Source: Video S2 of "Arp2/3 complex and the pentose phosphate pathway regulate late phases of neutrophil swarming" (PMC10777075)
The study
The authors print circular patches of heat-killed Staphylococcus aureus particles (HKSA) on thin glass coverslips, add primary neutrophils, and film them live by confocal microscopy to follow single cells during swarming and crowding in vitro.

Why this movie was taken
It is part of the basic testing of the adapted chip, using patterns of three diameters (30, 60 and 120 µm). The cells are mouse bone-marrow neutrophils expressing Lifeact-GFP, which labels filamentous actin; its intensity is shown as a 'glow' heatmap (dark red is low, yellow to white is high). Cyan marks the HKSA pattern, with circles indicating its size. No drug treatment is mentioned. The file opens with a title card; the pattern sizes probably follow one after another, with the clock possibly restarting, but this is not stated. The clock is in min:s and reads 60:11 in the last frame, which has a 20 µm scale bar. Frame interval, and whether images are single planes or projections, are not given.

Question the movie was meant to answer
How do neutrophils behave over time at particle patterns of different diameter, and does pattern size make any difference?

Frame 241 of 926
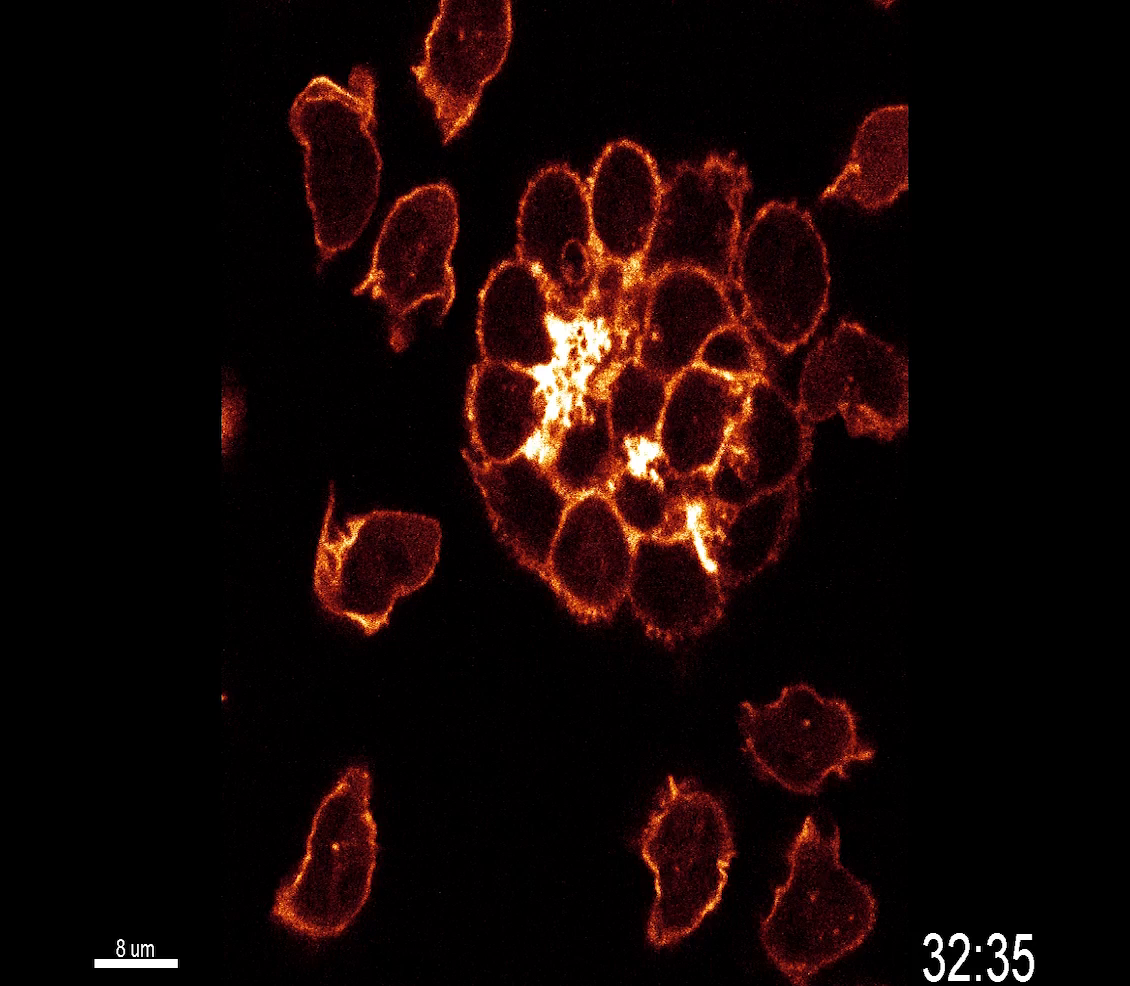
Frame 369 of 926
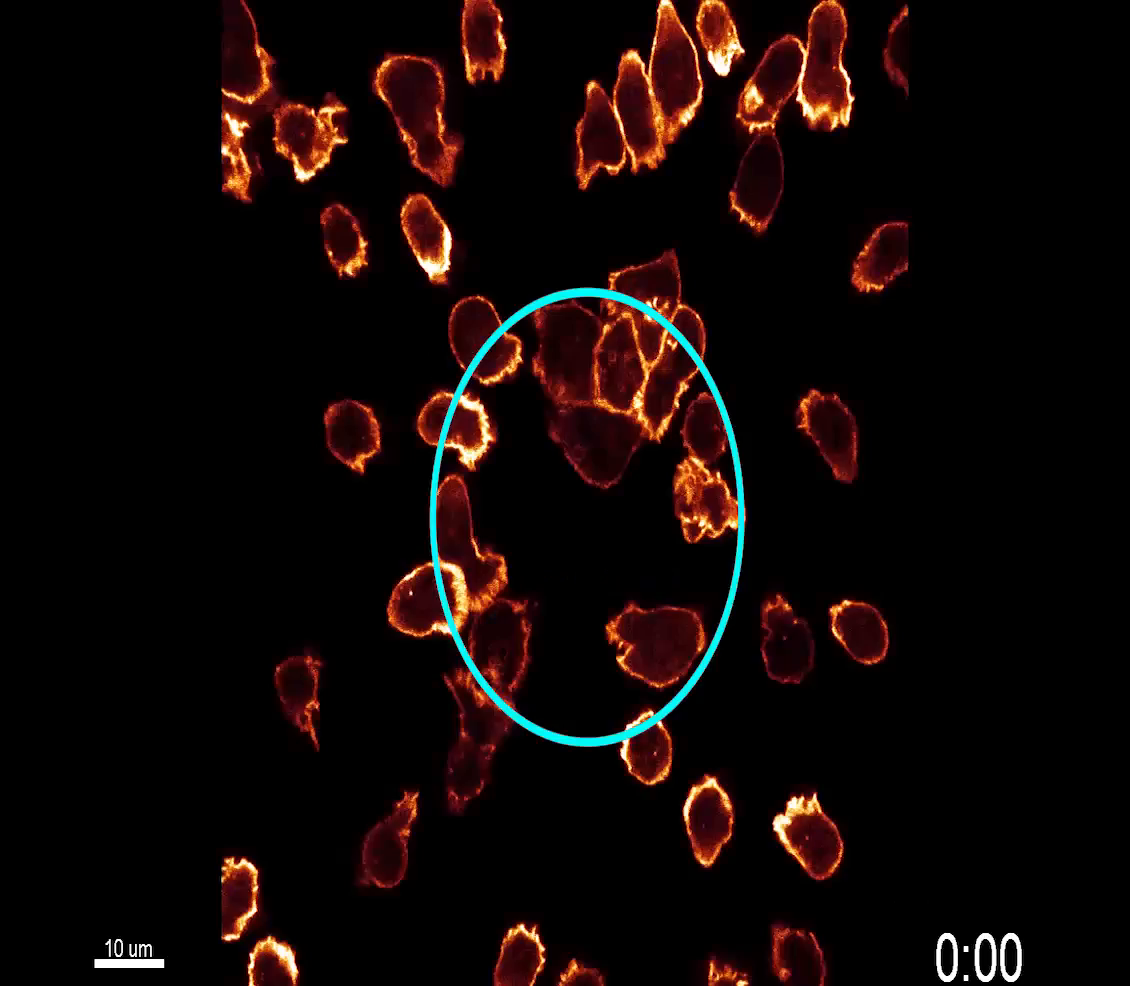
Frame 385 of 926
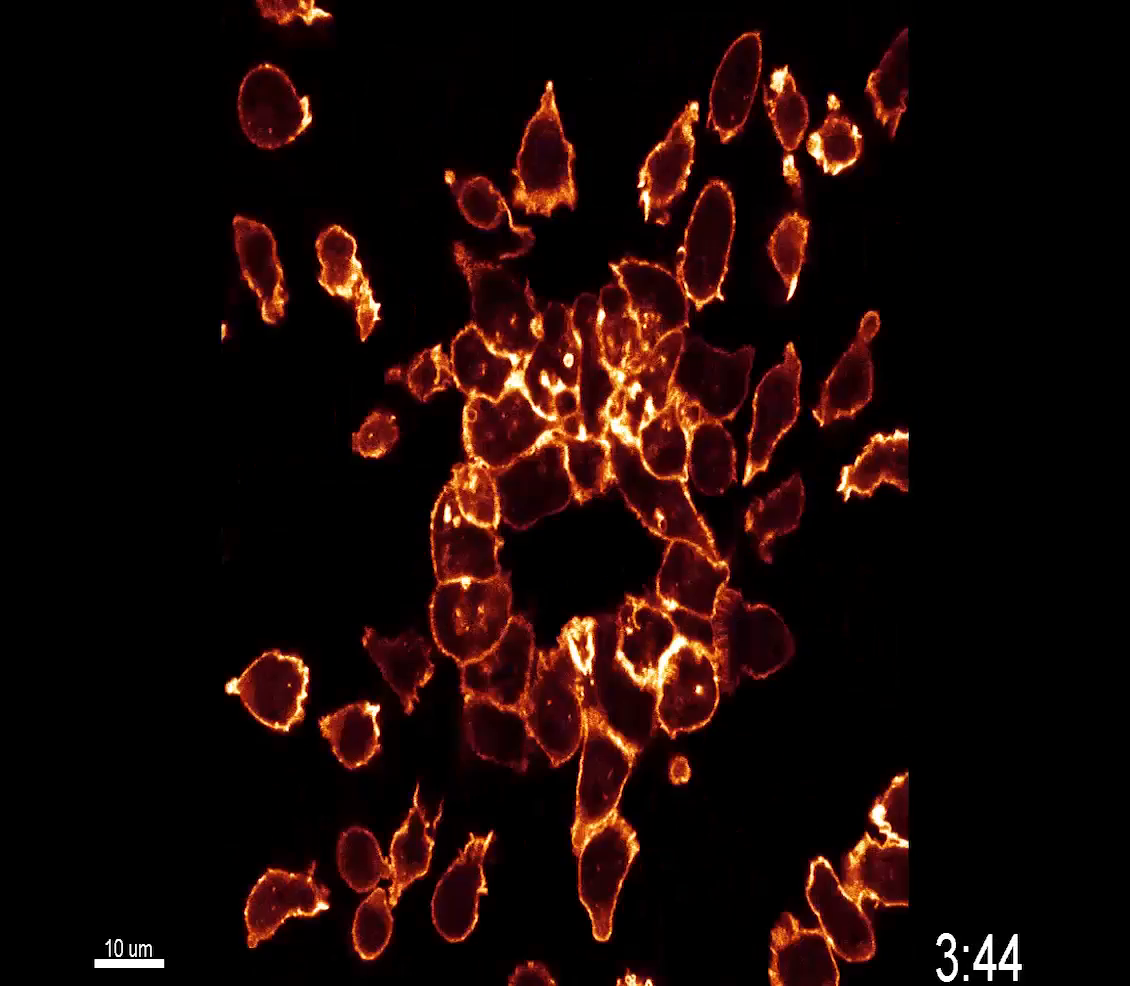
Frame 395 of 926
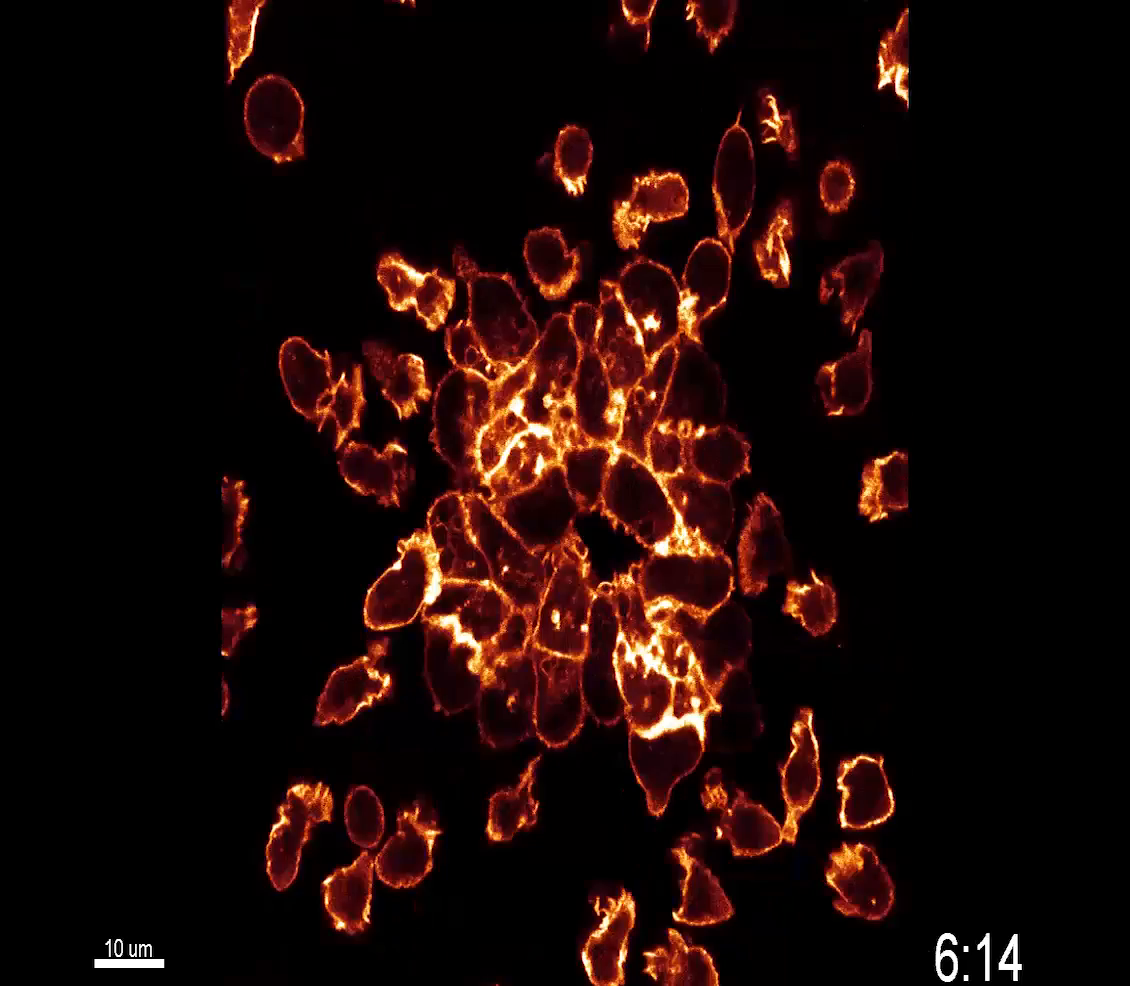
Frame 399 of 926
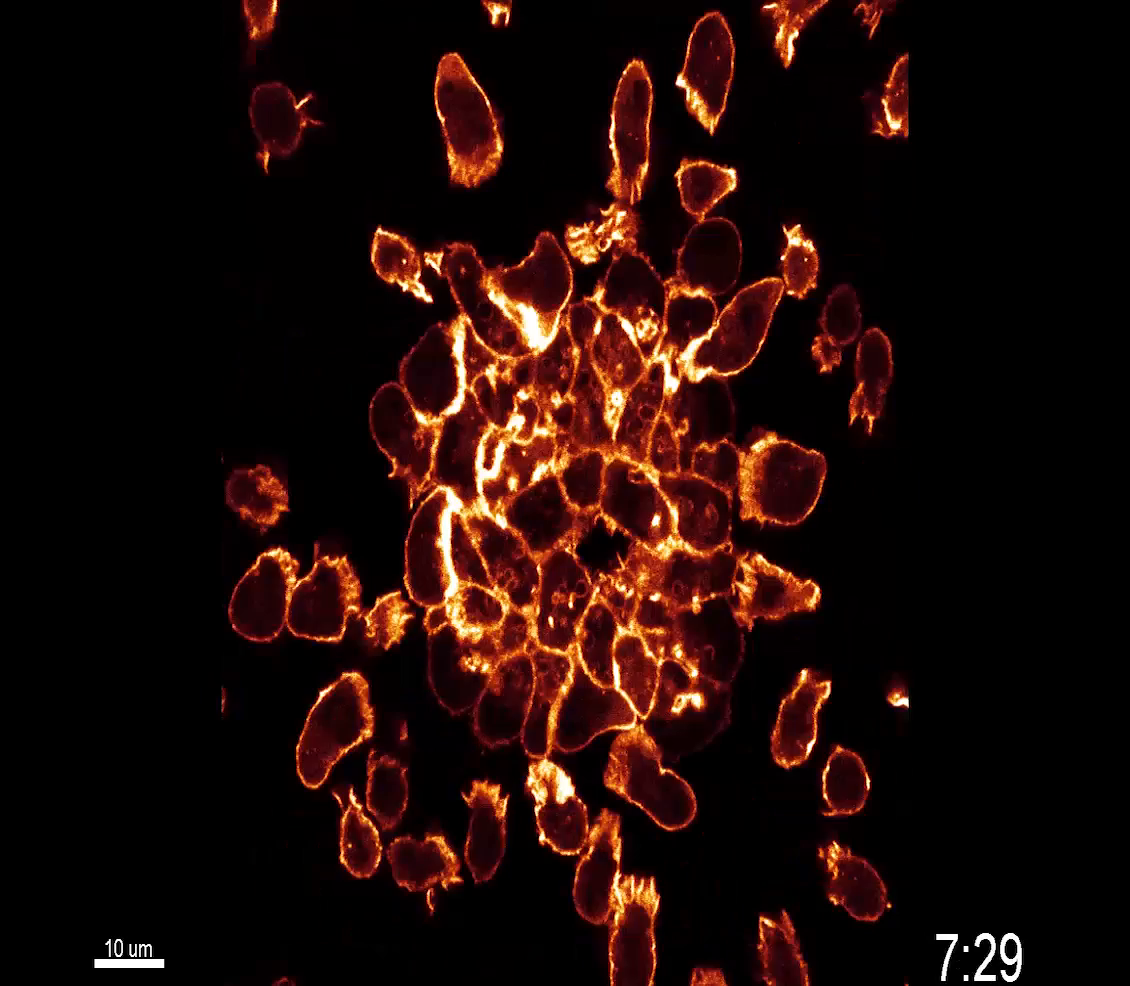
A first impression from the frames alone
A delayed, sieve-like F-actin mesh forms deep in a cluster that has already stopped growing, then mostly dismantles and leaves one fixed patch. Seen: the cluster reaches about 20 profiles by about 22 min with modest contact actin. Intense deep patches then appear by about 27 min. The largest is a continuous mesh with many small, similar dark holes at 30:05-37:35. It falls to compact patches by 40:06-42:36, and one stays in nearly the same place to 57:38. Known: neutrophils polymerise actin around phagocytic targets, and stiff or immobilised targets can stall uptake. Inference: neighbouring cells may be making arrays of cups around glass-bound bacteria, or interdigitating protrusions around one another. The delay after accumulation and the abrupt loss suggest a threshold or collective step rather than a simple response to arrival. A dying, actin-rich cell remnant could explain the lasting patch.

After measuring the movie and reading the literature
Sieve-like actin in swarm resembles phagocytic cups
In one neutrophil cluster, a holey bright actin patch probably shows cells wrapping many glass-bound bacteria, a structure the paper already describes, and its apparently late start and partial loss cannot be separated from the height of the single image plane.

Neutrophils swarming onto one 30 µm disc of heat-killed bacteria form a compact cluster that stops growing at about 20 min. The first reader saw bright, sieve-like actin appear afterwards, shrink, and leave one fixed patch. That holds for this one cluster. There is one real image per 2.5 min, so the mesh rests on five images. Bright core actin climbs from 4.5 µm² at 25:04 to 33.4 at 37:35 and is 9.1 at 42:36; the remnant then stays within 1 µm in six of six images from 45 to 58 min. Holes are about 0.5 µm across and, in three of four images measured, about 1 µm apart.

The deciding tests cannot be run on this file: it has no live bacterial channel, z-stack or death dye. What the mesh is must be judged by resemblance. The best match is phagocytic cups and actin-coated phagosomes on clumped bacteria. In Video S6, where bacteria are labelled, a cell covering a dense island makes a holed actin sheet by about 4:34, and thick rings remain near 60 min. Holes there held more bacterial signal than points 0.7 µm away at six of eight times, but one was tied, one reversed, and only 18-48% of holes passed the particle cut-off. Averaged actin around S6 particles showed a central peak, not a ring, even before a cell arrived, so channel bleed is likely. Fig 5B, Fig 6 and Fig S4 show the structures more cleanly.

The claimed delay and collective collapse are weaker. Fig S1C labels this view a focal plane. In Video S3 bright actin falls up the stack and bacteria vanish within its lower third. In Fig 6A a mesh at the glass lies below a plane of mostly cell outlines. In S6, dips in bright actin coincide with loss of particles. Free cells here show no clear focus step, but only 2-6 could be measured. A whole-field shift, local lifting into the plane, and true local uptake all remain open. S6 and the Fig S4 example show cups starting on contact, though neither is a matched 30 µm recording.

The source paper already reports these structures as phagocytic cups; it does not discuss this episode in what I read. Long-lived actin at stalled uptake and uncoating after internalisation are known in macrophage-type cells. What is left as new is the timing of one mesh, which a single plane cannot interpret. A z-stack of a 30 µm swarm with labelled bacteria would decide it.

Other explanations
1. Whole-field focus shift as main cause of timing (about 30%). For: in the S6 stack, bright actin and particle count fall together at frame 293 (0.31%, 46 particles) and recover at 301 (4.15%, 107), with a similar dip at 353; the 60 µm section jumps 13.5 to 5.2 to 9.4% at frames 429-455. Against: free-cell area and texture show no clear step at 25-27 or 37-42 min, on only 2-6 cells per frame; neighbours keep mid-height outlines through all 5 mesh images.
2. Real delayed formation and dismantling, threshold or collective (about 20%). For: bright patches rise from 3 to 7 within 2.5 min in an already full cluster. Against: S6 and the Fig S4 example start cups at about 4:34-4:40, on contact; the paper reports cups within seconds (Fig 5C). Those are not 30 µm single-plane swarms, so this is not excluded.
3. Dying or dead actin-rich remnant (about 12% for the lasting patch). For: compact, immobile. Against: retains small holes like S6's late rings. Untested without a death dye.
4. Interdigitating protrusions between neighbours (about 10%). For: the mesh lies between cell outlines. Against: hole spacing near S6 particle spacing. Untested without a membrane dye.
5. Compression or repeated-frame artefact (<2%): persists across distinct images.

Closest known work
PMC10777075 (source; passages and figures opened) is nearest: same assay, same actin rings and sheets around labelled HKSA. Left as new: only the timing and fixed remnant of one mesh in one cluster, which is not separable from plane height.
PMC5897098 (opened): macrophage F-actin cuffs on hyphae that cannot be engulfed last at least 90 min. Same: long-lived actin at stalled uptake. Differs: macrophages, long fungal filaments, no crowding.
PMC7744523 (opened): F-actin round phagosomes disappears after internalisation and re-forms without Syk. Same: loss of actin coat. Differs: macrophage-like HL60, zymosan or Candida.
PMC9329332 and PMC8585483 (not opened; abstracts): podosome arrays and actin 'teeth' in phagocytosis; differ in macrophages or antibody targets.

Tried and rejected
Free-cell focus proxies (area, solidity, edge brightness, texture) were too few and noisy to prove or exclude a plane change. Averaged actin profiles round S6 particles gave no ring, only a central peak, already present before cell contact; this counts against using them as cup evidence. A first hole count over all bright actin was non-specific, finding holes in frames without the large mesh, and was replaced by a check, still without a null. One cell versus several as owner could not be resolved with one actin colour. S6 scale ignores perspective in the rendered view, so sizes are approximate.

